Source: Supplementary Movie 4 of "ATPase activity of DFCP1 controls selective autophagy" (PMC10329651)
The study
The authors investigate what DFCP1 does in autophagy. DFCP1 is a protein found on omegasomes, the specialised regions of the endoplasmic reticulum where autophagosomes assemble. They film human U2OS cells carrying normal DFCP1 or versions with single amino acid changes in its predicted nucleotide-binding region.

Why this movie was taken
It compares single omegasomes in three cell lines, stacked top to bottom: WT (normal DFCP1), K193A and T189A (point mutants). The cells' own DFCP1 was depleted by siRNA for 2 days and replaced by low levels of siRNA-resistant mNeonGreen-DFCP1. They also express SNAP-LC3B, an autophagosome marker, labelled with a far-red SNAP dye. Green is presumably DFCP1 and magenta LC3B; the legend does not state the colours. Cells were starved in EBSS and imaged live, one frame every 2 s. The printed clock (min:s) runs from 00:00 to 05:36. Scale bar 1 µm. A panel that turns completely black has probably run out of images.

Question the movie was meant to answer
How do the DFCP1 and LC3B signals at an omegasome change in shape, size and brightness over time, and do the three cell lines differ?

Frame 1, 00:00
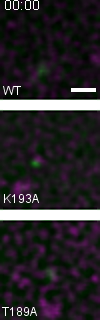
Each panel follows one omegasome, a patch of endoplasmic reticulum where an autophagosome is built. From other work, starvation activates the ULK1 and VPS34 kinase complexes, and VPS34 makes the lipid PI3P on ER-associated membrane. DFCP1 gathers there through its PI3P-binding FYVE domains and ER-targeting region. The omegasome typically widens from a dot into a ring that cradles the growing phagophore, while LC3B is lipidated onto the phagophore membrane. The omegasome then shrinks as the autophagosome closes and leaves. The mutations alter DFCP1's predicted nucleotide-binding pocket, so the comparison asks whether nucleotide binding or turnover is needed for this cycle. Because endogenous DFCP1 is depleted, the tagged version should do most of the work.

All three sites appear to be at an early stage. DFCP1 has collected into a single small punctum in each, barely above background in WT and T189A and more distinct in K193A, with no resolvable ring. These puncta are only a few hundred nanometres across, near the resolution limit, so a tiny ring could be hidden. LC3B is mostly a diffuse, grainy background; a weak patch touches the K193A punctum and some may overlap the T189A one, but neither is clearly a phagophore yet. K193A's brighter start may simply reflect a slightly later stage or higher expression.

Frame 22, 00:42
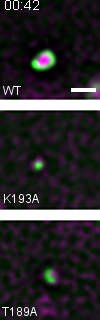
The WT site now holds a well-developed omegasome: DFCP1 forms a ring up to about 1 µm across, thicker at one end, around a strong LC3B core, as expected for ER membrane cradling a growing phagophore. It probably did not assemble here. Only a faint DFCP1 patch was present until 00:16, yet the full ring was there by 00:20, more than 1 µm from that patch. A few seconds is very short for recruiting DFCP1 and lipidating so much LC3B, so an existing omegasome more likely moved into focus, and the patch may have been its blurred image or another site. My earlier reading of WT as an early site is therefore doubtful. At 00:36 the ring briefly became a bar, then reopened by 00:42, which suggests tilting toward edge-on rather than constriction.

T189A shows more gradual growth: its DFCP1 roughly triples over 40 s and now curves into a small crescent with weak LC3B in its hollow. K193A also recruits DFCP1 steadily, its signal more than doubling, but the protein stays in a compact punctum with faint LC3B alongside. Since the starting stages differ, WT's larger size cannot yet be credited to nucleotide binding.

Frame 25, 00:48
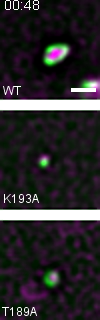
The WT omegasome keeps its organisation while it moves and deforms. DFCP1 still encloses a strong LC3B core, and the ring goes from rounded to elongated with little sign of net growth or loss. A thicker DFCP1 spot persists at one end, perhaps where the ring folds or joins other ER membrane. A second site carrying both DFCP1 and LC3B, at the edge of view on and off since 00:22, moves further in and is now sharp. It shares part of the ring's displacement, so some of the motion probably belongs to the surrounding ER or whole cell.

T189A now shows a small ring, about 0.6 µm across, with LC3B inside and toward one side. At 00:44, just before the ring opened, DFCP1 formed a bar with LC3B along one face, so a cup or tilted ring probably turned face-on rather than assembling that fast. This mutant can therefore form a ring and recruit LC3B, at least here.

K193A remains a compact DFCP1 punctum, but its adjacent LC3B is somewhat clearer, suggesting a small phagophore; any ring is unresolved.

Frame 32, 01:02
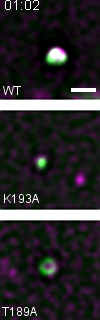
The WT omegasome and its phagophore change arrangement abruptly. At 00:50 DFCP1 still encircles an LC3B core, but two seconds later the two signals largely overlap in a more compact body, with LC3B protruding on one side and DFCP1 on the other, and they stay that way to 01:02. A change this fast, without loss of either signal, suggests the cup turned side-on, stacking phagophore over omegasome. Folding or partial constriction of the ring is also possible, and saturation hides the internal structure. Nothing yet shows the autophagosome leaving.

T189A's ring persists while drifting, with an open centre and LC3B inside and along one side. Its rim widens a little, to about 0.4 µm from crest to crest, and the hollow becomes clearer, so this mutant's ring is still growing.

K193A remains a DFCP1 punctum with LC3B attached. An LC3B punctum without detectable DFCP1 enters nearby at 01:00 and is about 0.65 µm further in two seconds later. One step cannot separate motor transport from drift. It is probably an autophagosome or autolysosome made elsewhere, since it did not bud from this site.

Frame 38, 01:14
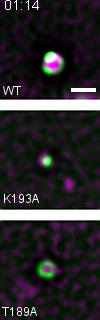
The WT omegasome opens back into a ring-like arrangement: from 01:04 the LC3B core reappears beside the overlapping region, and by 01:14 DFCP1 borders most of it again. Recovery without obvious loss of either signal favours the earlier tilting explanation over constriction. DFCP1 remains uneven, with a dense cap overlapping LC3B and a second concentration across the core that bulges at 01:12. These may be folds or ER connections, but a rotating ring would also look thicker where seen edge-on. The phagophore remains attached.

T189A keeps building its omegasome. The ring is now more evenly outlined around centred LC3B, about 0.7 µm across its outer edge, and its DFCP1 has risen by about a third since 00:48 as the rim widened. Slow, steady recruitment like this fits ER membrane being added around a growing phagophore.

K193A stays a compact DFCP1 punctum while its LC3B patch shifts around and over it. The separate LC3B punctum comes within about 0.8 µm at 01:08, then retreats without merging. Such a reversal, at 0.1–0.25 µm/s, could be bidirectional motor transport, probably of an autophagosome made elsewhere, and shows no delivery to this site.

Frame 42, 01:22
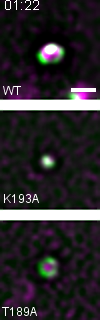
The WT omegasome keeps its phagophore, but its DFCP1 rim now looks less continuous. From 01:16 to 01:22 DFCP1 resolves into separate patches around the LC3B core: a dense cap that also carries LC3B, a lobe on the opposite flank and weaker segments between. The body also flattens between 01:20 and 01:22 as it jumps about 0.5 µm. The neighbouring site carrying both markers reappears in the same step, so the ER region or whole cell probably shifted. Tilting could explain the flattening; uneven PI3P or ER contacts might explain the patches. Nothing shows release.

In K193A, LC3B goes from beside DFCP1 to largely overlapping it by 01:16 and stays so. This probably reflects a small phagophore turning over or under the punctum, with no ring resolved. The separate LC3B punctum is gone by 01:16, having left the plane or field.

T189A's ring goes on widening slowly around its LC3B, the rim now about 0.5 µm from crest to crest against about 0.35 µm half a minute earlier, so omegasome expansion continues. A faint LC3B patch nearby looks ring-like by 01:20, possibly a DFCP1-free autophagosome, but it barely exceeds background.

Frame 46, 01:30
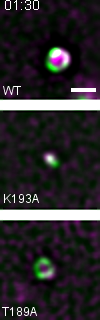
The WT omegasome rounds up again while holding its phagophore, so the flattening at 01:22 was reversible and fits tilting or deformation better than collapse. Both markers are also stronger than at any earlier time, with LC3B about double its amount at 00:28, so this phagophore has been growing and not merely turning. DFCP1 still forms a dense cap, but from 01:24 the cap's outer edge extends beyond LC3B, as if the omegasome membrane there is now seen beside the phagophore rather than stacked on it. By 01:30 DFCP1 links the cap to the opposite lobe along one flank and overlaps LC3B along the other. LC3B dims at its centre at 01:28, a hint that it lines a cup or vesicle, though closure cannot be judged.

In K193A, the compact punctum becomes an elongated body, with LC3B overlapping DFCP1 at one end and a DFCP1-only tail at the other. This probably shows a small phagophore attached to one end of an omegasome strand, or an edge-on cup; no ring is resolved.

T189A's omegasome keeps recruiting DFCP1 and its rim widens slightly further, while LC3B shifts partly toward one flank by 01:30. The nearby LC3B patch loses its ring-like outline, weakening my autophagosome suggestion.

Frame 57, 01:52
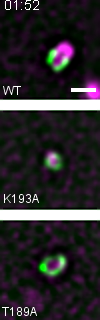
The WT phagophore now extends beyond its omegasome. LC3B begins to bulge from one side of the DFCP1 ring by 01:36, and by 01:44 most of it forms a cap while DFCP1 stays toward the opposite end. At 01:48 DFCP1 appears as two lobes at the LC3B body's base, as a ring seen edge-on would. By 01:52 it forms a U with LC3B filling its open end and only weak LC3B in its hollow. The autophagosome may be starting to emerge, although a cup turning side-on could look the same. They remain attached, but DFCP1 has fallen by roughly a fifth since 01:30 while LC3B has fallen less, so the omegasome may have passed its peak.

K193A alternates between a bar and a small rounded outline of DFCP1 around LC3B, seen at 01:38 and 01:52. A tiny ring or cup changing tilt now explains it better than my earlier omegasome strand.

T189A's ring still encloses LC3B and keeps widening, from about 0.55 to 0.65 µm between rim crests. It also gains a dense DFCP1 spot on its rim by 01:42, possibly a fold or ER junction. Its brief elongation at 01:52 may be tilt or deformation.

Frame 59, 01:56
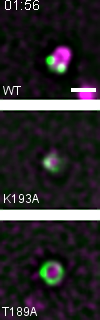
The WT phagophore stays attached to an omegasome that is now probably seen side-on. The DFCP1 U shortens by 01:54 and resolves by 01:56 into two dense spots about 0.5 µm apart at the base of the LC3B body, with only weak signal between them. A ring cut edge-on would look like this, and its return after 01:48 favours tilting over the rim breaking up. DFCP1 is nevertheless still declining, so tilt is not the whole story. LC3B is dimmer inside the body, fitting a cup or vesicle projecting from the ring, but neither closure nor release is shown.

T189A's ring rounds up again by 01:54, so its elongation at 01:52 was probably tilt. It now spans about 0.9 µm across its outer edge, continuing its steady growth around centred LC3B. The dense rim spot persists, so it is not a single-frame feature.

K193A keeps a small DFCP1 outline around LC3B at 01:54, supporting a tiny ring or cup; by 01:56 one flank weakens, probably through tilt or focus.

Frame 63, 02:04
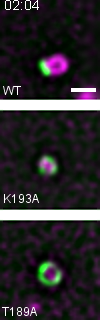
The WT autophagosome now projects clear of its omegasome, with DFCP1 confined to one pole. The two DFCP1 spots at the base persist at 01:58, then the outer one weakens at 02:00. By 02:04 they have joined into a short cap about 0.6 µm long. The LC3B body swings with the cap and shows a closed-looking outline around a dim centre, as a cup or vesicle would in optical section. Because this polarity has now lasted about 20 s through changing orientation, real emergence is more likely than tilt alone. DFCP1 has also dropped to about half its 01:28 level, so the cap is probably the omegasome ring narrowing and shedding DFCP1 at the phagophore's neck, although rotation could also merge the spots. The two remain attached, so neither closure nor release is shown.

K193A now resolves a DFCP1 ring, about 0.7 µm across around LC3B, clearest at 02:02. This mutant can therefore organise an omegasome around a phagophore too.

T189A's ring holds at about 0.9 µm with LC3B centred. Its dense spot shifts slightly along the rim and lengthens by 02:04, probably through rotation or tilt, with no sign of constriction or emergence.

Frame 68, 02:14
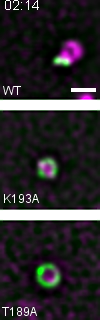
The WT autophagosome stays polarised on its omegasome, now for about 30 s through rotation and a shift of nearly 0.5 µm between 02:12 and 02:14. This strengthens the case for emergence over tilt alone. At 02:08 DFCP1 forms a straight bar about 0.7 µm long across the base of the LC3B body, as an edge-on ring would. From 02:10 LC3B tapers between the rounded body and the bar, like a neck. By 02:14 DFCP1 resolves into two dimmer lobes, with more LC3B overlap at the inner one. The bar does not shorten further in these ten seconds, so constriction is not progressing visibly, but its DFCP1 stays well under half the amount in the earlier ring, which fits an omegasome already past its widest. The pair moves together, so the autophagosome remains tethered; closure is unresolved.

K193A keeps its ring at about 0.7–0.8 µm around LC3B, so this organisation is stable rather than a passing view. T189A's ring also holds its size, its dense DFCP1 spot fixed on one side of the rim. Neither mutant shows LC3B emerging, but both started smaller than WT, so stage could explain this.

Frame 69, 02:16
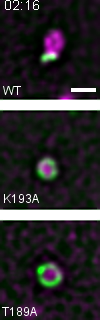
The WT autophagosome stays tethered to its omegasome through another abrupt move. The DFCP1 bar shifts about 0.5 µm in two seconds and the LC3B body about 0.8 µm, swinging more upright over it. A separate LC3B structure nearby is displaced in the same direction by a similar amount, so most of this is probably the surrounding ER or cell moving, not the autophagosome pulling away. DFCP1 keeps its length, about 0.6–0.7 µm, and its two lobes are now linked more continuously, so the gap at 02:14 was not the rim breaking up. LC3B still overlaps mainly the inner lobe, which suggests an off-centre attachment or an oblique view of the ring. The LC3B body looks longer and its dim centre less distinct, probably through reorientation, so closure remains unresolved.

Both mutants keep their rings without clear change in size. In K193A, LC3B looks more centred, within the usual frame-to-frame variation; T189A keeps its dense rim spot and its central LC3B.

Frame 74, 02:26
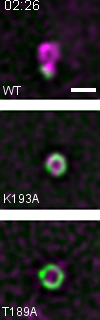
The WT omegasome is losing ground at the base of its autophagosome. Between 02:16 and 02:24 DFCP1 shortens only slightly, from about 0.65 to 0.5 µm, and fluctuates as the pair swings. By 02:26 it is dimmer and more ragged, at about a quarter of its 01:28 level. Focus or tilt probably adds to the last drop, but the decline has run for over 40 s, and DFCP1 rose in both mutants during much of that time, so bleaching is an unlikely cause. DFCP1 leaving as PI3P falls would explain it. LC3B now forms a rounded body with a dim centre, narrowing to a dense LC3B knob against the DFCP1. This is the clearest neck so far, supporting emergence from the omegasome. The body remains connected, and closure is still unproven.

K193A's ring moves about 0.4 µm as a unit in the last two seconds, carrying its LC3B, and stays about 0.8 µm across. LC3B now overlaps more of the rim around a dimmer centre, possibly marking the phagophore edge. T189A keeps its ring size, but its dense DFCP1 spot projects outward from 02:20, favouring an attached ER junction over a fold within the rim.

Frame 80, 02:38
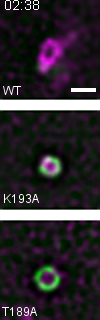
The WT omegasome shrinks to small remnants at the neck of its autophagosome. DFCP1 recovers at 02:28, so part of its dimming at 02:26 was focus or tilt. From 02:30 it splits into a patch on the LC3B neck and a spot beyond it; in other omegasomes constriction also ends in one or two DFCP1 dots (PMC10761139). The neck patch fades by 02:36, while the spot lies about 0.4 µm from the neck, dims, and is nearly undetectable by 02:38. LC3B stays bright around a dark lumen, so focus on the whole structure cannot explain this, though the omegasome alone could have left the plane. Because the previous dimming reversed within seconds, one faint frame does not show that the omegasome has gone or separated. LC3B keeps a short tail, so membrane closure is not proven.

K193A's ring persists around LC3B without clear shrinkage. T189A's ring is at its widest about 02:28, with rim crests nearly 0.8 µm apart, but its dense rim spot disappears then, suggesting a transient ER contact or projection, or one that left the plane. Neither mutant shows emergence, although their earlier stage could still explain that.

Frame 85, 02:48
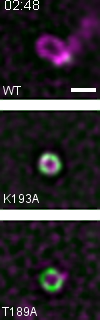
The WT autophagosome still carries a remnant of its omegasome, so the near-disappearance at 02:38 was largely focus or orientation. A compact DFCP1 spot is visible at the LC3B neck by 02:40, is clearest at 02:42 and stays at that pole through 02:48. It spans roughly 0.3–0.4 µm, against the earlier bar of about 0.6 µm, with only about a sixth of the DFCP1 of the full ring. The omegasome has therefore probably contracted and shed most of its DFCP1, although an oblique view could shorten it too.

Between 02:46 and 02:48 the DFCP1-marked pole swings about 0.8 µm while the LC3B body shifts less, so the structure pivots as one unit and DFCP1 stays attached. LC3B outlines a dark lumen, but closure remains unproven.

T189A's omegasome has begun to contract: its rim narrows from nearly 0.8 µm at 02:28 to under 0.7 µm, and its DFCP1 is falling too. LC3B touches the outside of the rim at 02:48, possibly the first sign of the phagophore moving off. K193A still holds its ring at about 0.8 µm and is still adding DFCP1, so it has not reached this stage.

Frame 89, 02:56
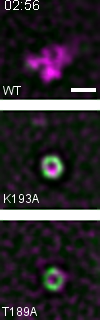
The WT autophagosome is again carrying very little DFCP1, probably because the last of its omegasome is dispersing or being shed. DFCP1 marks the tip of a dense LC3B knob at 02:50, when a weaker patch also appears at the other lower edge of the body. It is reduced to a dim outer fringe by 02:54 and is barely detectable by 02:56. Because a similar fade at 02:38 reversed, this one needs to persist before I call it final. LC3B still outlines a lumen at 02:54, but within two seconds it resolves into a dimmer rounded body, a dense knob and an arm tipped with the residual DFCP1. This may be the neck stretching away from the omegasome remnant, or rotation separating overlapping membranes, including the neighbouring LC3B structure. Neither closure nor scission is shown.

T189A's omegasome keeps contracting, its rim now about 0.6 µm across, while LC3B recurs along the same outer flank. Loss of DFCP1 together with LC3B collecting on one side fits constriction with early emergence, although an adjacent vesicle could also lie there. K193A keeps its ring around LC3B, with DFCP1 still accumulating, and shows neither.

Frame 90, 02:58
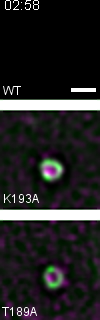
The WT record ends here: the panel is completely black, background included, so the images have run out and nothing happened to the autophagosome in this step. WT is therefore last seen at 02:56, with barely detectable DFCP1 at the tip of an LC3B arm. The persistence test I set for that loss cannot be made, and closure and scission stay unproven. Still, over about two and a half minutes this site went from a DFCP1 ring around LC3B to an LC3B body projecting from a shrinking DFCP1 remnant, the order expected when an autophagosome leaves its omegasome. The sequence was perhaps cut because DFCP1 had gone.

Both mutant omegasomes continue. K193A keeps its closed ring, slightly more oval, with LC3B spread across the lumen and overlapping one flank of the rim, probably through tilt; it shows neither constriction nor emergence. T189A's ring is narrower again, continuing the contraction of the past half minute, with weak LC3B along the same outer flank. Their later start still prevents a fair comparison of total duration.

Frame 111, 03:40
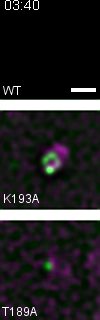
The T189A omegasome completes the contraction that began about 02:30. Its rim narrows from about 0.55 µm at 03:00 to 0.4 µm at 03:08, while LC3B shifts from the lumen to the flank where it had recurred. By 03:12 DFCP1 is a short, partly filled body, and by 03:28 a punctum about 0.4 µm across, which is dimmer by 03:40 with only faint LC3B beside it. DFCP1 falls by about three quarters over this interval, so it is being lost and not only packed tighter, probably as PI3P falls and the phagophore moves off. LC3B also fades, so drift out of focus may contribute and autophagosome closure or release cannot be confirmed. This mutant can evidently collapse its ring, at least here.

K193A's DFCP1 peaks about 03:02 and its ring stays evenly rounded until 03:14. At 03:16 it elongates and gains a dense DFCP1 spot at one pole, drawn out as a tail at 03:18. The spot persists while the rest of the rim weakens and total DFCP1 falls by about a third. LC3B projects from the opposite side at 03:20, draws back, then bulges out again from about 03:34. This is probably the start of phagophore emergence and rim loss, though tilt or an adjoining vesicle is possible. WT's panel remains blank.

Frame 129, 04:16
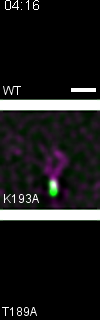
The K193A autophagosome emerges as its omegasome contracts and sheds DFCP1. LC3B beside the DFCP1 ring develops a dark lumen by 03:52, so my alternative of simple tilt at 03:40 now looks less likely. DFCP1 first resolves into two spots at its base at 03:48, as an edge-on ring would, reopens as a smaller ring at 03:52, then gives two spots again, a bent bar at 04:04 and a compact patch about 0.5 µm across by 04:08. By 04:16 it is a bright rod, half overlapping the LC3B neck. More than half of the DFCP1 present at 03:02 has now gone, yet what remains is packed brightly into the rod, so constriction and release seem to run together. LC3B flares open above the neck; that may be an incomplete cup or an optical section, so closure is unproven.

In T189A, DFCP1 fades almost to background by 03:58, while LC3B shows a faint ring beside it at 03:52. That favours DFCP1 release from an emerging autophagosome over the focus drift I considered. Its last images are at 04:02, so separation is not shown. Both mutants can evidently reach emergence, at least here.

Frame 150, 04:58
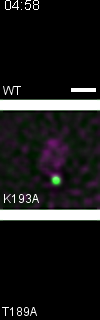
The K193A omegasome finishes collapsing to a compact punctum while its autophagosome stays at its tip. DFCP1 shortens from a rod about 0.6 µm long at 04:16 to a rounded spot by 04:30, then narrows more slowly to roughly 0.35–0.4 µm by 04:58, near the resolution limit. The spot stays round as the LC3B body above it reorients, favouring real contraction over an end-on view. LC3B withdraws from the DFCP1: the strong overlap fades, a dense LC3B neck remains at 04:36, and by 04:58 only weak signal reaches the spot. The neck is probably thinning or detaching, but scission is not shown. The LC3B body rounds out to about 1 µm wide and dims, its lumen less distinct, perhaps through focus, bleaching or LC3B removal.

DFCP1 keeps leaving slowly, down to less than a third of its peak, yet the spot is still bright half a minute after it rounded up, whereas T189A's was fading within about ten seconds. That alone does not mark K193A as abnormal: a WT site filmed with the same markers in another movie of this study also kept a collapsed DFCP1 spot for about a minute. WT and T189A have no further images here.

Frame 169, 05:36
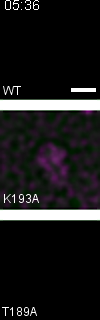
The K193A autophagosome finally loses its DFCP1. The collapsed omegasome stays a bright punctum on the tapered LC3B pole through 05:12, swinging with it, so the two are still tethered. At 05:16 only a faint haze remains, but a weak spot is back against the LC3B body from 05:18 to 05:28, so part of that drop was movement or focus. The spot is much dimmer than before, fades again by 05:30 and is undetectable at 05:36. LC3B remains throughout, with a roughly 1 µm outline and a dim lumen clearest at 05:30, so drift of the whole structure cannot explain the loss. DFCP1 release as PI3P falls, or departure of the remnant, probably does. Closure remains unproven.

K193A therefore completes the same sequence: ring, contraction, LC3B emergence, DFCP1 loss. DFCP1 is followed for about 5.5 min, against roughly 4 in T189A and under 3 in WT, but the WT site was caught already formed, and a WT site with the same markers in another movie of this study also lasts about 5.5 min. A safer contrast is the last stage: K193A takes about two minutes to lose DFCP1 from its peak, against little over one in T189A and WT. That fits slower constriction, though single sites cannot establish it.

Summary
During starvation, DFCP1 gathers on PI3P-rich ER to form an omegasome, which cradles an LC3B-positive phagophore and then lets the autophagosome leave (known from other work). All three sites showed a version of this cycle. WT had only a faint DFCP1 patch at 00:00 but a full ring, up to about 1 µm across, around LC3B by 00:20, probably because an existing omegasome moved into focus. Its DFCP1 still rose to a peak near 01:28. LC3B bulged out from about 01:36, DFCP1 fell from about 01:42 and had halved by 02:04, when LC3B projected clear. DFCP1 was barely detectable at 02:56, the last WT image.

T189A grew from a punctum to a ring by 00:48 and widened steadily, from about 0.35 to nearly 0.8 µm between rim crests, until 02:28. It then contracted without a long pause, was a punctum by 03:28 and had lost most DFCP1 by 03:58. K193A recruited DFCP1 slowly, stayed compact for over a minute and a half, and held a ring about 0.6 µm between crests (0.8 µm overall) from about 02:20. It began losing its rim about 03:16, was a compact patch by 04:08 and lost DFCP1 by 05:36. LC3B outlived DFCP1 most clearly in K193A. Closure and scission were never shown.

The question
The movie answers this partly. How the signals change is fairly clear: DFCP1 goes from punctum to ring, then to a bar or punctum at the LC3B base, then fades, while LC3B moves from inside the ring to a body projecting from it (WT 01:22, 02:14, 02:56; K193A 02:56 to 05:36). Both mutants form rings and collapse them. Total duration here (under 3 min in WT, about 4 in T189A, 5.5 in K193A) is a poor guide, because WT was caught already formed and a WT site with the same markers in Supplementary Movie 3 also lasts about 5.5 min. That WT site also needed over two minutes to build up, like K193A, so slow ring formation is not a mutant feature. The stage that stands out is the last. From 90% to 15% of peak, DFCP1 takes about 75 s in both WT sites and in T189A, but about 125 s in K193A. This agrees with the authors' later account that mutants defective in ATP binding or hydrolysis expand normally but constrict late (PMC10761139). T189A does not visibly show that delay here. One site per line, saturation and focus changes prevent a firm comparison; many tracked omegasomes are needed.

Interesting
1. The delay may sit in constriction rather than assembly. In Supplementary Movie 2 (p62 as cargo marker, DFCP1-knockout cells) the same decline takes roughly 1.5 min in WT, 2 in T189A and 4.5 in K193A, around wider omegasomes, so the mutations may matter more when there is more ring to close. PMC10761139 proposes that DFCP1's ATPase is needed only for large omegasomes. Low confidence from single sites; plot constriction time against maximum ring size for each line.

2. DFCP1 ends as a compact patch at a tapered LC3B neck in WT and K193A. It may mark the last ER tether or the closing phagophore mouth. Correlative electron microscopy in other cells found phagophores already closed or nearly closed while the omegasome was still wide (PMC9562894), which favours a tether. Moderate confidence in the arrangement, low in its function; test with correlative electron tomography and ESCRT or ATG2 markers.

3. A dense DFCP1 spot forms on the rim in every line: WT from about 01:04, T189A from 01:42 to 02:26, K193A from 03:16, and the WT site in Supplementary Movie 3. It is therefore part of normal omegasomes, not a mutant defect. In K193A it lies opposite the side where LC3B emerges. It could be an ER junction, membrane fold or local PI3P source. Low confidence; image with an ER marker and PI3P probe in three dimensions.

